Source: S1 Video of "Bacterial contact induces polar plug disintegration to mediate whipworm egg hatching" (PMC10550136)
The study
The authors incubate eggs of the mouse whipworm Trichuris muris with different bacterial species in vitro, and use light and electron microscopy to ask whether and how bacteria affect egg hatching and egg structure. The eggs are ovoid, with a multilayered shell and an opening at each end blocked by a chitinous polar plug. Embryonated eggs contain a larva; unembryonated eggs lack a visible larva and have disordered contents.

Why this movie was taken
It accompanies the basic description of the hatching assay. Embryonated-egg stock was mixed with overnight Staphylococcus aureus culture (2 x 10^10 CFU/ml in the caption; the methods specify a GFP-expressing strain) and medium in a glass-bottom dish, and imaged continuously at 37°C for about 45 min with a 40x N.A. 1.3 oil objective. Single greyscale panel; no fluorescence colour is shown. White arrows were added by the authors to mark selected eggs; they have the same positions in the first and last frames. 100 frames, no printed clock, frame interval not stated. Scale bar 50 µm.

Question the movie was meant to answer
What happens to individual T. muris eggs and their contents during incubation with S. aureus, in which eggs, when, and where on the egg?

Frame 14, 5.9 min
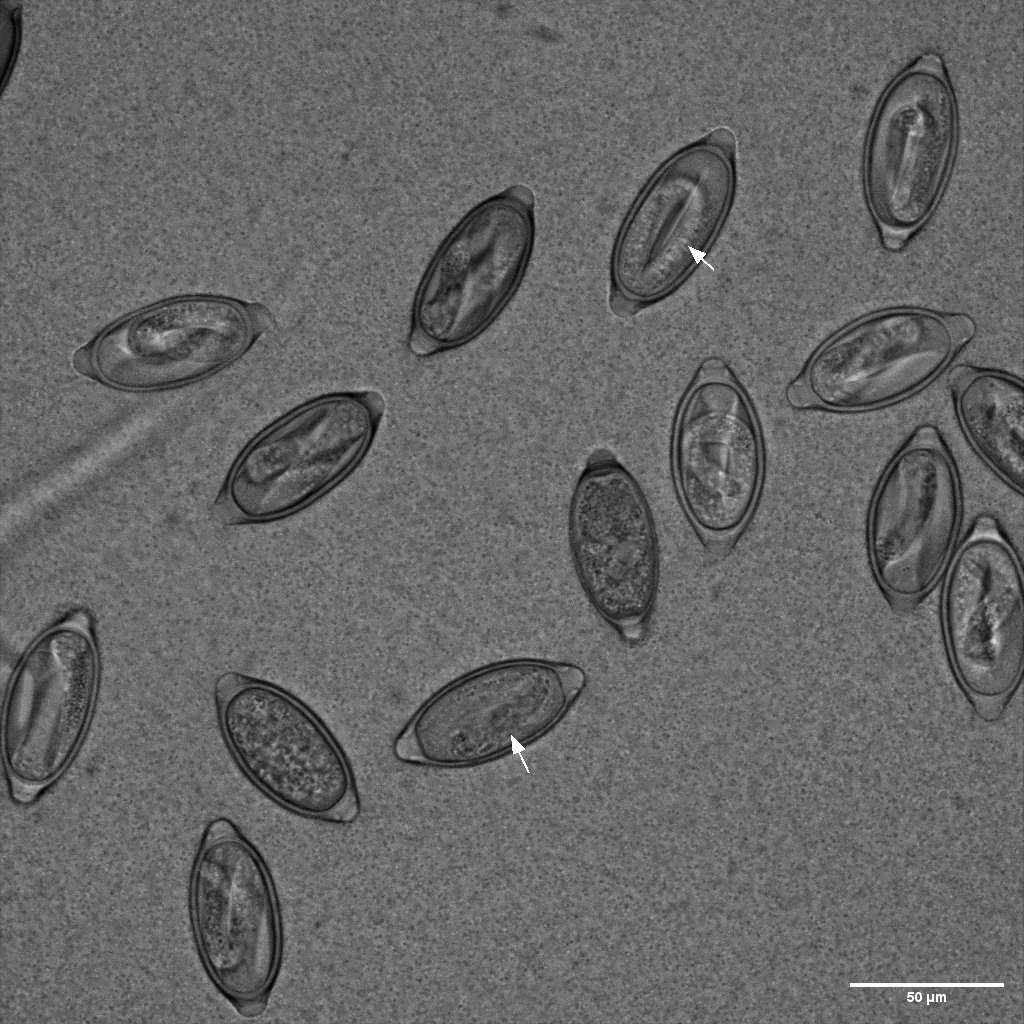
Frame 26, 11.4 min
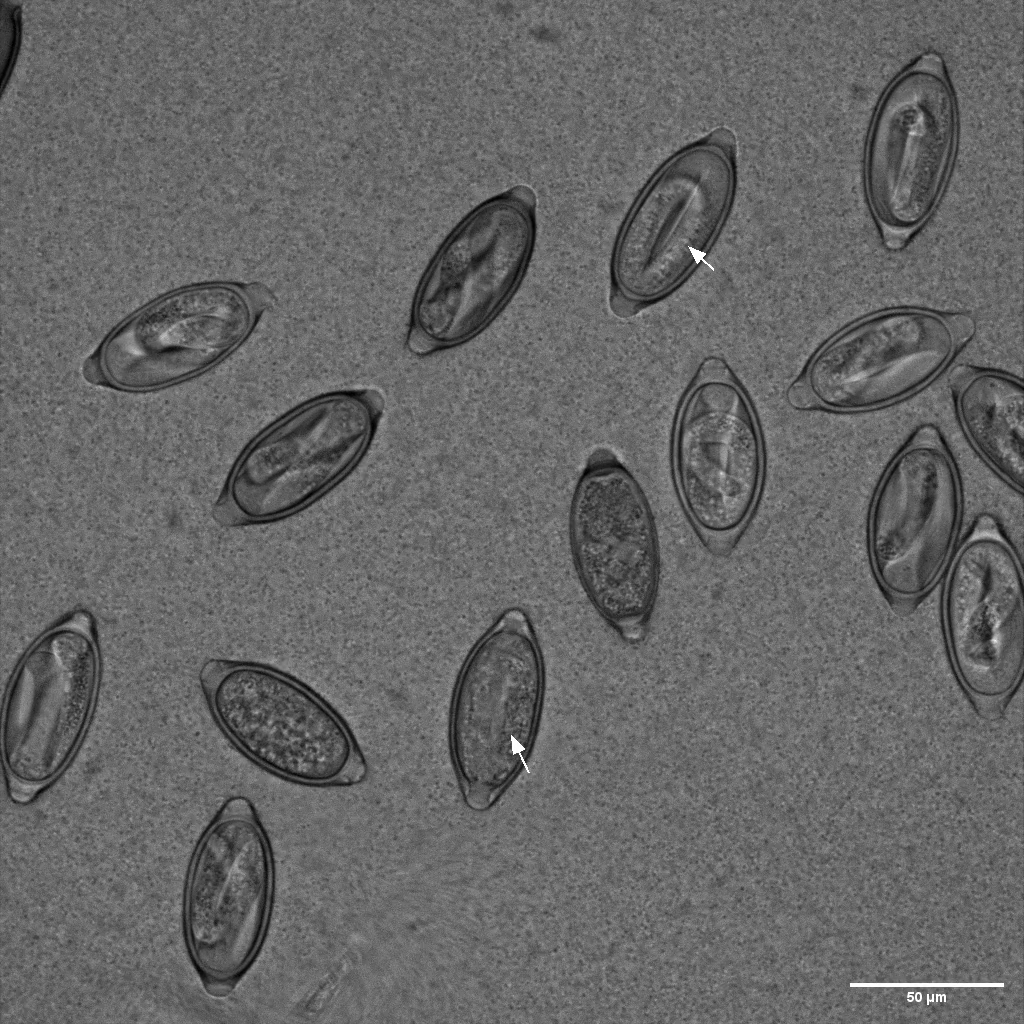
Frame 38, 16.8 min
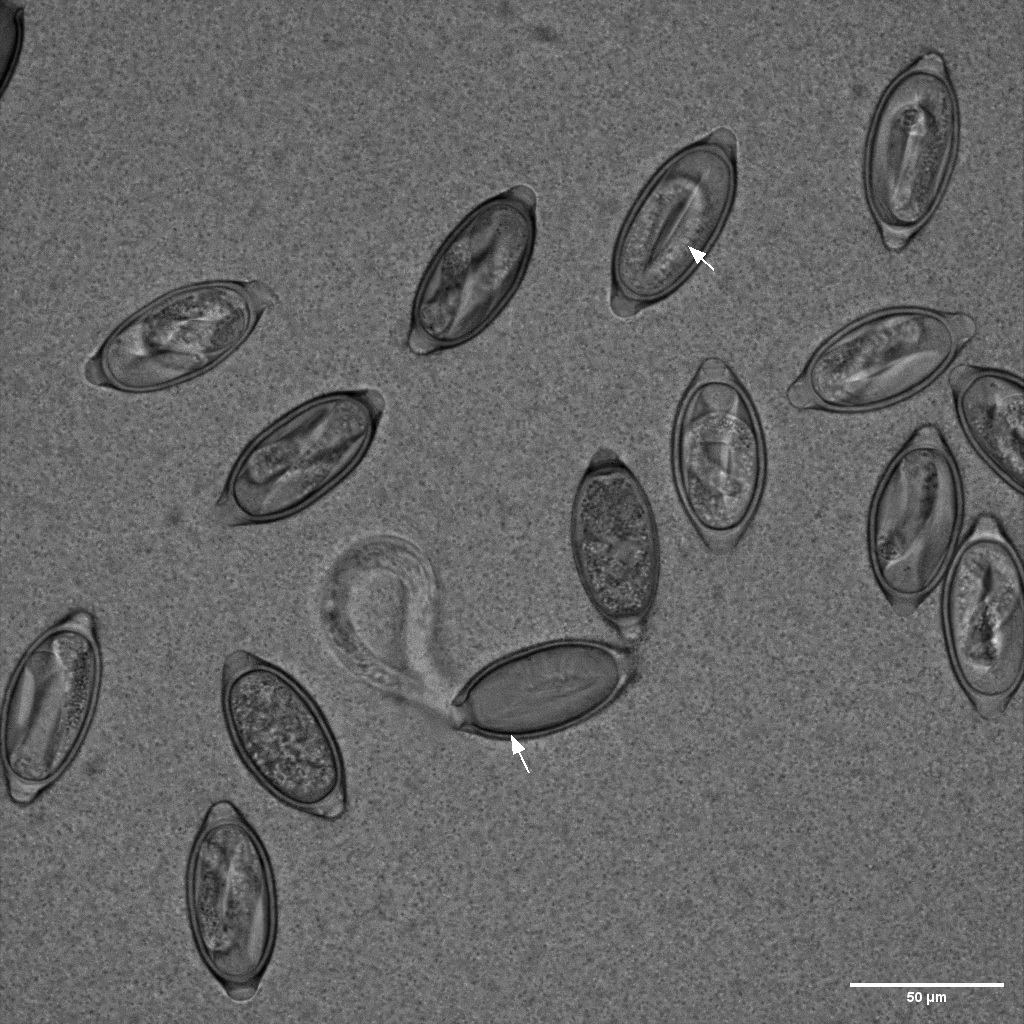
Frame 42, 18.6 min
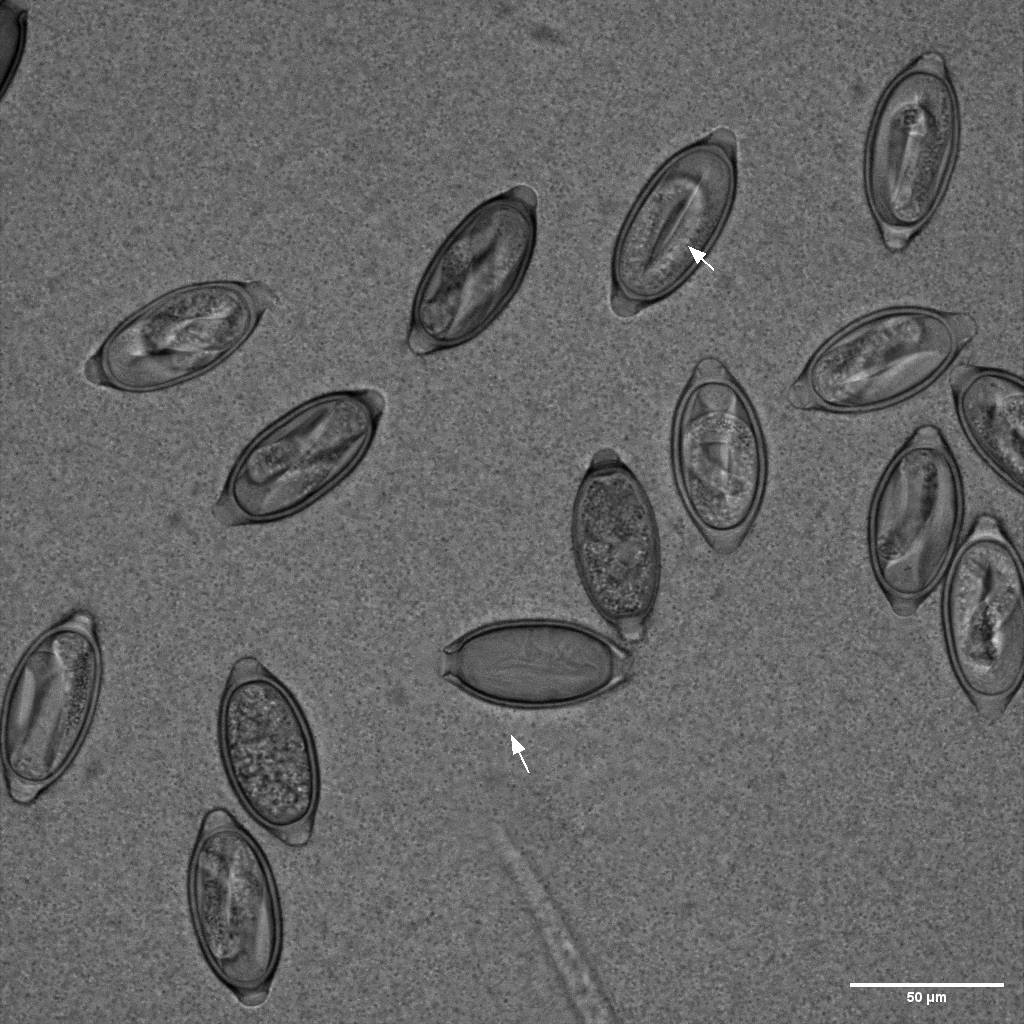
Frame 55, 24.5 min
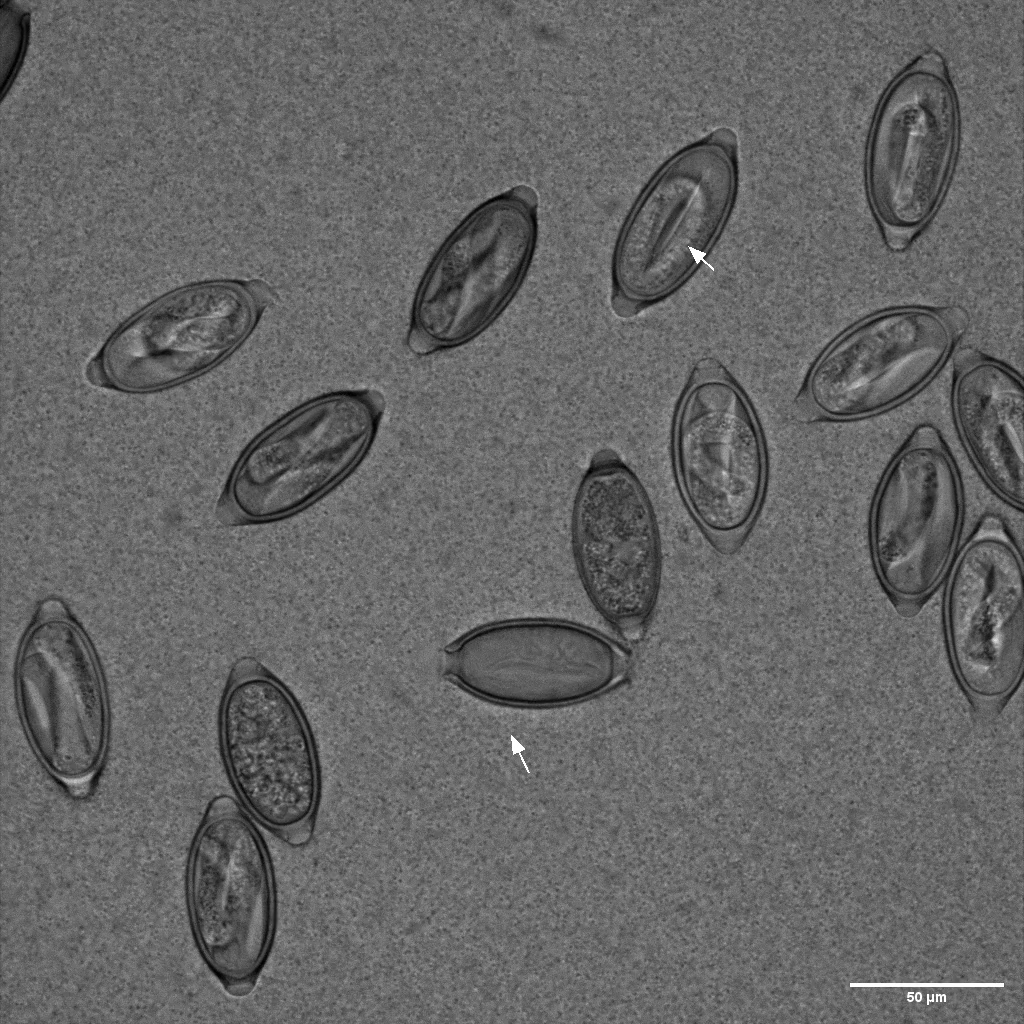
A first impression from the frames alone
Larval folds lose contrast minutes before either plug visibly opens, and only in eggs that go on through the sequence. In the frames, each of these eggs changes from crisp light-dark folds to a dull granular interior after its larva starts moving, while both plugs still close the poles. The lower arrowed egg dulls by about 5.5-5.9 min, the upper arrowed by 31-33 min, the cluster egg by 28-31 min and the dark egg by about 39.5 min. Contrast stays low when the cluster larva is still, so motion blur is not enough. The upper-left larva moves in bouts, keeps its contrast and stays inside. Inference: exchange of fluid or solute across the inner eggshell layer may mark commitment to hatching before the plugs open, which would put a permeability change upstream of visible plug failure. Trehalose loss and water uptake are known in other nematodes but are not shown here. A larva that uncoils or presses flat against the wall could also lose fold contrast.

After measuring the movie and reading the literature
Whipworm eggs fade inside before hatching
In four whipworm eggs of one movie the folded larva began to move and the egg's inside lost contrast; three of them then hatched 9 to 13 minutes later, but whether fluid entered the egg or the larva merely rearranged itself was not tested.

What was not tested comes first. To say that the inner barrier opens, one needs dye entry, a phase image or a trehalose assay, paralysed larvae, and eggs without live bacteria. This movie has none, and the only other movie is a fixed reconstruction. One test that could be done, whether contrast returns when the larva recoils, came out partly against the idea: it returned in part before breach in 2 of 3 hatching eggs.

The observation itself is real. A resting larva is a set of crisp bright and dark folds. In 4 of 4 named eggs it starts to move, and within about 1.5-5 min coarse contrast falls from about 14-17 to about 6-10, with fine texture little changed. Three of these eggs hatch on film, 9-13 min after the half-fall and 6-9 min after it show visible plug change; here the plug change follows dulling in all three. The fourth is unresolved. Five reliably tracked larvated neighbours never dull, including the upper-left egg, whose larva moves and dips only briefly. In the cluster egg the larva lies still for about 16 frames with contrast down by a third, so blur is not needed.

The cause is less secure. The dark line between shell and contents at the poles fades in 3 of 4 dulled eggs, clearly before the folds only in the lower egg. Posture alone does not easily give that, so a change of fluid or inner lining is plausible. Against it: the dark egg has no clear wall fading; the line also weakened in two undulled eggs that turned or drifted; no widening of the shell was seen in the two measurable eggs; and diluting the fluid alone should sharpen the larva, unless it also takes up water.

The source-paper passages read do not report or plot the fading; they infer from fixation that bacteria make the shell permeable. The nearest paper opened, PMC11819529, already gives activation with endosmosis and plug swelling from 1981 work, and proposes that plug damage lets in the water that wakes the larva. Permeability change and rehydration are established in cyst nematodes. What remains is the visible order and lead time in three eggs, and the unread 1981 paper may already hold it. Invisible early plug leakage is not excluded.

Commitment: fluid or solute exchange contributes, 0.48; posture and packing alone, 0.35; membrane rupture without exchange, 0.13; artefact, 0.04. "Commitment to hatching" stays an inference from one movie.

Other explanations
1. Posture and packing only (about 0.35): an active larva spreads along the wall and its lens-like folds vanish. For: folds go during vigorous movement and partly return on recoil in 2 of 3 hatching eggs; the dark egg shows no clear wall change. Against: the wall line fades in 3 of 4, in the lower egg before the folds, though the larva may lie on the wall.
2. Inner membrane stripped or ruptured by the larva, mixing inner and outer fluid without exchange with the medium (about 0.13). For: inner line changes soon after movement begins. Against: nothing decisive; not separable in brightfield.
3. Blur, focus, lamp drift or tilt (about 0.04). For: tilt does alter the wall line. Against for the folds: still interval in the cluster egg, fine texture kept, stable neighbours.
4. Larval death: excluded in the 3 eggs whose larvae emerge; not excluded in the dark egg.

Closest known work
NEAREST: PMC11819529 (opened at passages), T. muris. Same: summarises Panesar & Croll 1981 as activation of the quiescent larva, widespread then localised movement, egg volume increase likely by endosmosis, plug swelling; hypothesises that initial plug degradation lets water in, rehydrating and activating the larva; names an inner permeability barrier membrane. Differs: no optical dulling in the passages read; proposes plug damage first.
LEFT AS NEW: only the visible order in single eggs (movement, fading, then visible plug change) and its lead times, in 3 eggs. Invisible earlier plug damage is not excluded.
Panesar & Croll 1981: not available, not read; may already describe this.
PMC10550136 (source, opened): plug disintegration before exit; shell permeability inferred from fixation.
PMC9956659 (opened at passages), potato cyst nematode: eggshell permeability change, trehalose out, water in, rehydration before hatching. Differs: species, no polar plugs, no such timing in the passages.
PMC3606346 (opened at passages): T. muris hatching sequence of about 2 min.
PMC4501204 (opened at passages): hatching counts.
PMC7694664 (opened): no match for trehalose.

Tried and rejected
- Egg swelling by shell width: none seen in the 2 measurable eggs; apparent 1-2% narrowing may be optical.
- Mean interior brightness as a phase proxy: about -3 in upper, cluster and dark, inconsistent in lower; not used.
- Comparison with the empty shell: placement failed; those numbers are not used.
- First cluster ROI misplaced, replaced.
- "Contrast does not return": rejected, partial return in 2 of 3 hatching eggs.
- "Only in eggs that hatch": narrowed to 3 of 4 dulled eggs seen to hatch; 1 unresolved, and undulled eggs were followed only to 45 min.
- "Wall fading in every egg" and "wall fading always first": rejected, 3 of 4 and 1 of 4.

